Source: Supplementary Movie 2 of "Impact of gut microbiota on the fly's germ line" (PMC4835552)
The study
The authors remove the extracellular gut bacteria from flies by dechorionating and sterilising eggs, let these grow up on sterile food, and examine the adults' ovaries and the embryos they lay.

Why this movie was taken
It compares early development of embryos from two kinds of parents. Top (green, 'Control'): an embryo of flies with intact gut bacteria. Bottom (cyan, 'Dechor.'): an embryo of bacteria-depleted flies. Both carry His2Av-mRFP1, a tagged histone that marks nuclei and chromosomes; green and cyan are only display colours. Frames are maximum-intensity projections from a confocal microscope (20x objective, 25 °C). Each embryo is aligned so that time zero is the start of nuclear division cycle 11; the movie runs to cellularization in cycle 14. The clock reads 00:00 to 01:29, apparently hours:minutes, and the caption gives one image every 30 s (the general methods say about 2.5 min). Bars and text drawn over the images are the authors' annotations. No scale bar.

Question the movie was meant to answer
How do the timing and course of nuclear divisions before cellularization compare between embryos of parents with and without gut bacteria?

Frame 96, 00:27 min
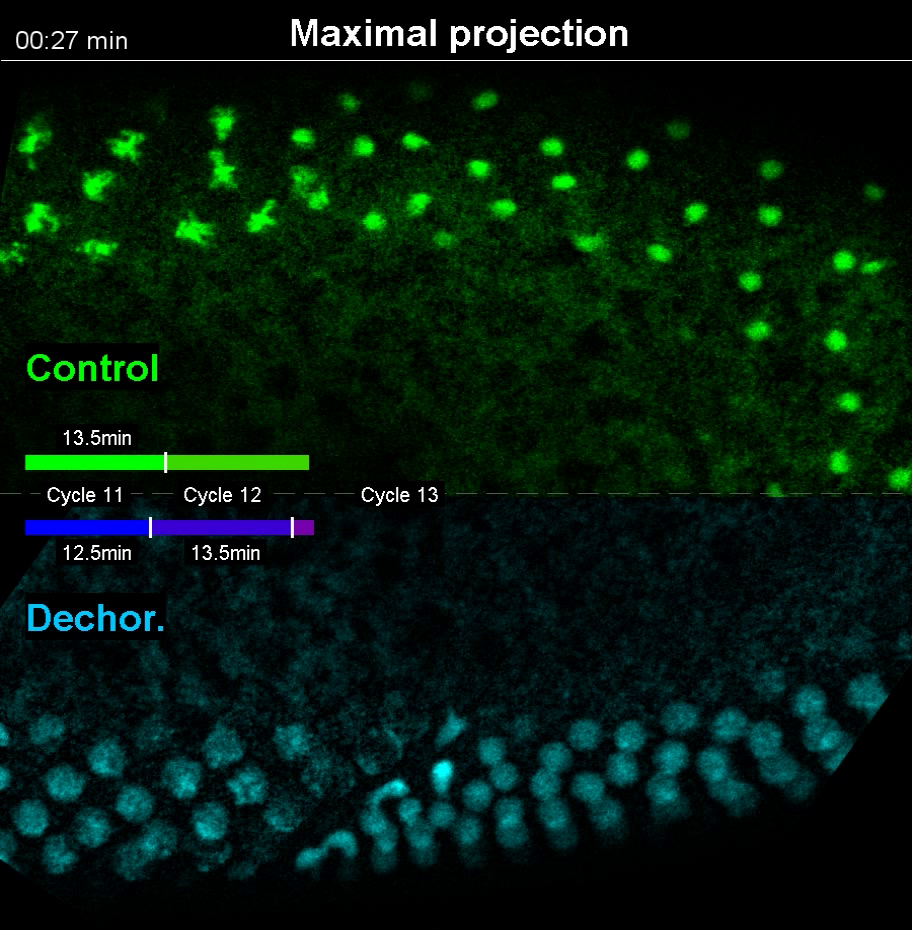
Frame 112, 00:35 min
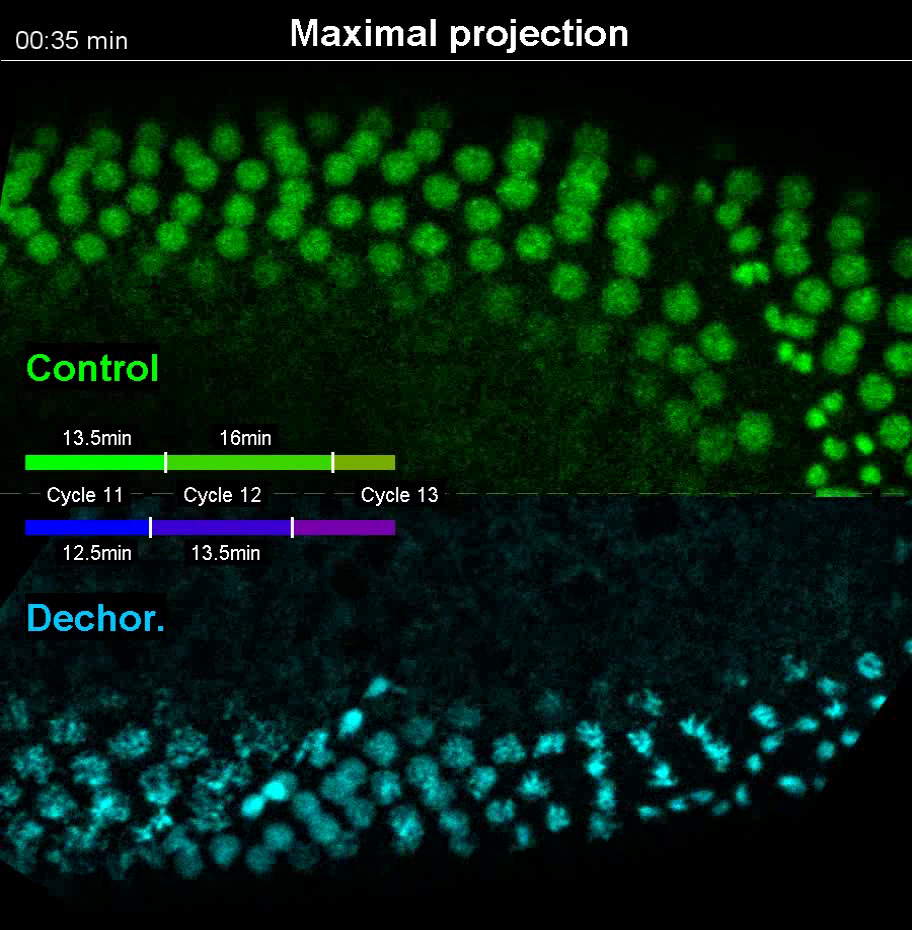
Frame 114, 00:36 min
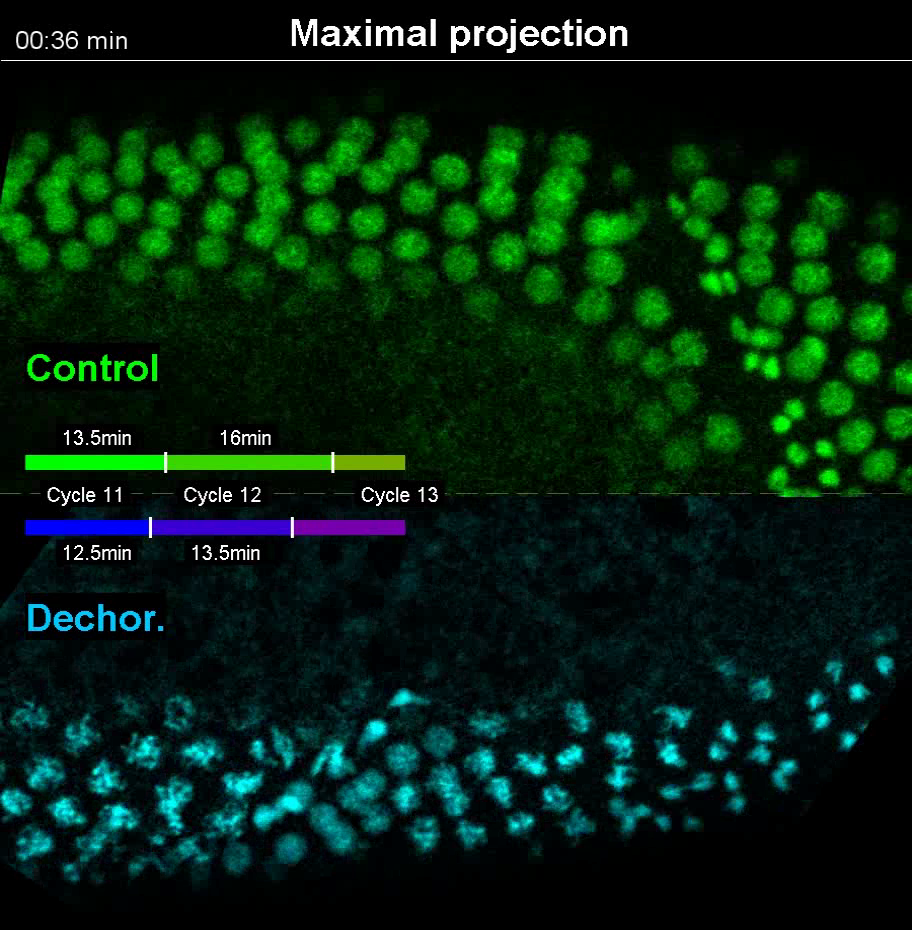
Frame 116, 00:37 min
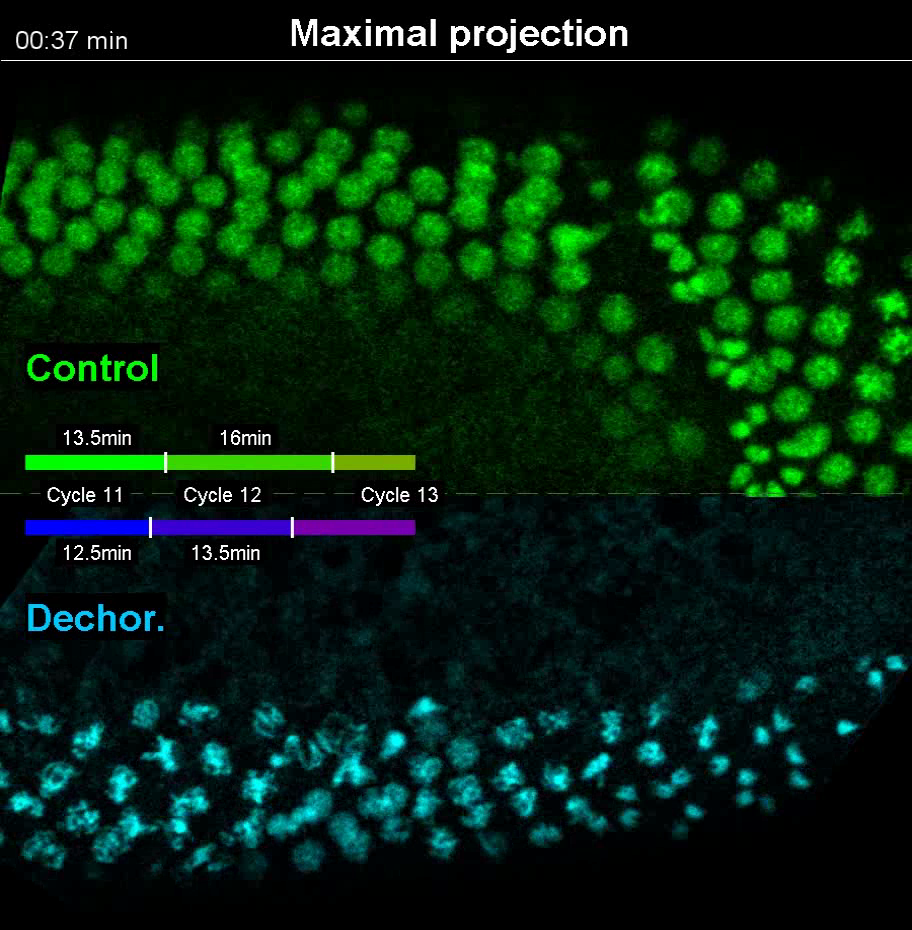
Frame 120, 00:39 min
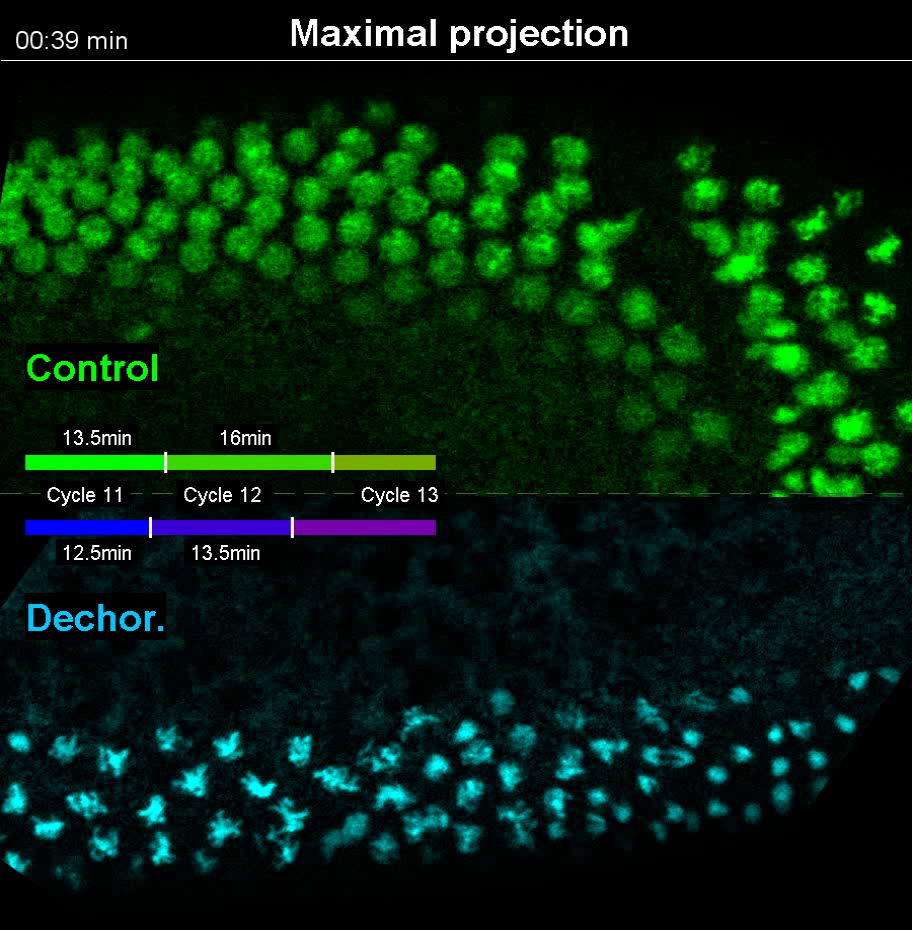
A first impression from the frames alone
One syncytium makes different numbers of divisions in its two halves. The frames show the leading half dividing at about 4, 15-16 and 36-40 minutes. The lagging half exits a mitosis at time zero, divides at about 12 minutes, and does not divide again until 42-44 minutes. Mitotic wave 12 stops partway at about 23-27 minutes and the nuclei beyond it skip that division. The lagging half divides once more and then rests, without making up the lost division. In normal syncytial embryos neighbouring regions share a division number, so a stable one-generation mosaic in continuous cytoplasm is unusual. My inference is that a slow wave reached the lagging half after a time- or density-dependent brake, such as Chk1 activity or Cdc25 loss, had risen there. Final lagging spacing resembles the control's, so it is unclear which half is abnormal.

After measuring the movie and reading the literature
Two halves of one embryo divide unequally
In one fruit-fly embryo a wave of nuclear division died out partway across, so after the start of the movie nuclei on one side divided three times and those on the other side only twice before cells formed.

The cause of this event cannot be tested here: there is one embryo, no cell-cycle sensor, and nothing before time zero. What can be tested is whether two regions of one syncytium divide unequally, and they do.

A fly embryo before cellularization is one cytoplasm whose nuclei normally divide in waves crossing the whole surface. In the bacteria-depleted embryo one wave stops partway. By eye, the right half divides at about 4-8, 15-20 and 36-41 minutes. The left half finishes a mitosis at time zero, divides at about 9-13 minutes and next at about 41-44 minutes. Seven of seven left-half nuclei that I tracked and viewed make no division in between. The same tracking catches the middle division in right-half nuclei, and the authors' freeze-frames stop the clock, so they hide nothing. The sample is small because the linker kept few full-length tracks.

I then followed eleven nuclei around the place where the wave stops. Three complete mitosis. Three condense and collapse into crescents or lumps without visible separation. One partly condenses and disperses, one is only slightly textured before fading, and three stay in interphase. My first impression, that condensed nuclei return to normal interphase, is thus not supported beyond one or two nuclei, and I withdraw it.

Before the wave the right half is sparser; afterwards the order reverses, and final spacing is nearly even. These distances are projected and the right-hand bins hold few nuclei. They fit a known rule, that local nuclear density sets how many fast divisions a region makes. In shkl mutants the sparse region makes a partial extra division (PMC12678481). I give this about 55%. A density-independent brake, or stress and mitotic failure, remains possible; heated embryos show crowding, asynchrony and failed mitoses. If the right half was one generation behind at time zero, its extra division was a catch-up.

Bacterial depletion should not be blamed. The control embryo also has an out-of-phase patch with bright lumps at its border, whose divisions leave view. Its visible lagging side does divide near 27 minutes, when the depleted embryo's left half does not.

The paper reports shorter cycles and an unchanged overall division number, and neither its text, Fig. 2 nor Supplementary Fig. 5 shows a regional difference. Its 26-minute mark coincides with the stalled wave, so the annotated durations cannot all describe the left half. The likely closest study (PMC9090985) could not be opened. This is a clear single case of a known kind.

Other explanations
1. Time- or checkpoint-dependent brake, independent of density (about 22%). For: halves are already several minutes apart in the previous division; the front stops among condensing nuclei. Against: the sparse half is the one that divides, as density predicts. Not separable here.
2. Imaging stress, heat, hypoxia or local mitotic failure stops the wave (about 20%; may combine with the above). For: 3 of 11 border tracks collapse, the control also shows large phase lags and bright lumps, and 29 C embryos show crowding, asynchrony and a lagging centre (PMC13197460). Against: lagging nuclei away from the border look normal and divide at ~43 min.
3. Leading half one generation behind at time zero, so the extra division is a catch-up. Compatible with sparser start and even end; cannot be tested. It changes which half is abnormal and the total, not the count seen. It can hold together with the best explanation.
4. Division missed through freeze-frames, time gaps or flow (<2%): clock continuous, nuclei followed across the interval.
5. Projection overlap or splicing (<1%): border nuclei belong to one continuously moving sheet.

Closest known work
PMC12678481 (opened, relevant passages): the nearest paper read. shkl mutants have uneven nuclear density and frequent partial extra divisions in the low-density posterior. Same: one-division regional difference in one syncytium, extra in the sparse part. Left as new here: it occurs in an embryo with no stated maternal mutation, in the next-to-last round, with a border where some mitoses fail.
PMC9090985 (Hayden 2022, Cullin-5): cited there for the phenotype; attempt to open failed, so it may contain these details too.
PMC13197460 (passages): heat causes crowding, asynchrony and mitotic failure; no regional skipped division in passages read.
PMC5374399 (passages): maternal-haploid embryos; final density and extra cycle vary between embryos.
PMC7162543 (passages): PpV embryos with 13 or 14 divisions, scored per embryo.
Seen in search only, not opened: PMC7608951, PMC3813724, PMC9259616.

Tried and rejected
Condensed nuclei at the front returning to interphase as a main feature: came out against (at most 1-2 of 11), withdrawn. Freeze-frames as cause of a missed division: rejected. First density pass picked up cytoplasmic speckle, replaced by gated versions. Whole-field counts: nuclei flow in and out, replaced by tracks. Integrated histone signal as a test of re-replication: spoiled by neighbours, saturation and depth, so ploidy is open. Texture index at the front: contaminated by bright neighbours (high values for dim nuclei), so fates were called by eye. Repeat in another movie: only the hatching movie available.

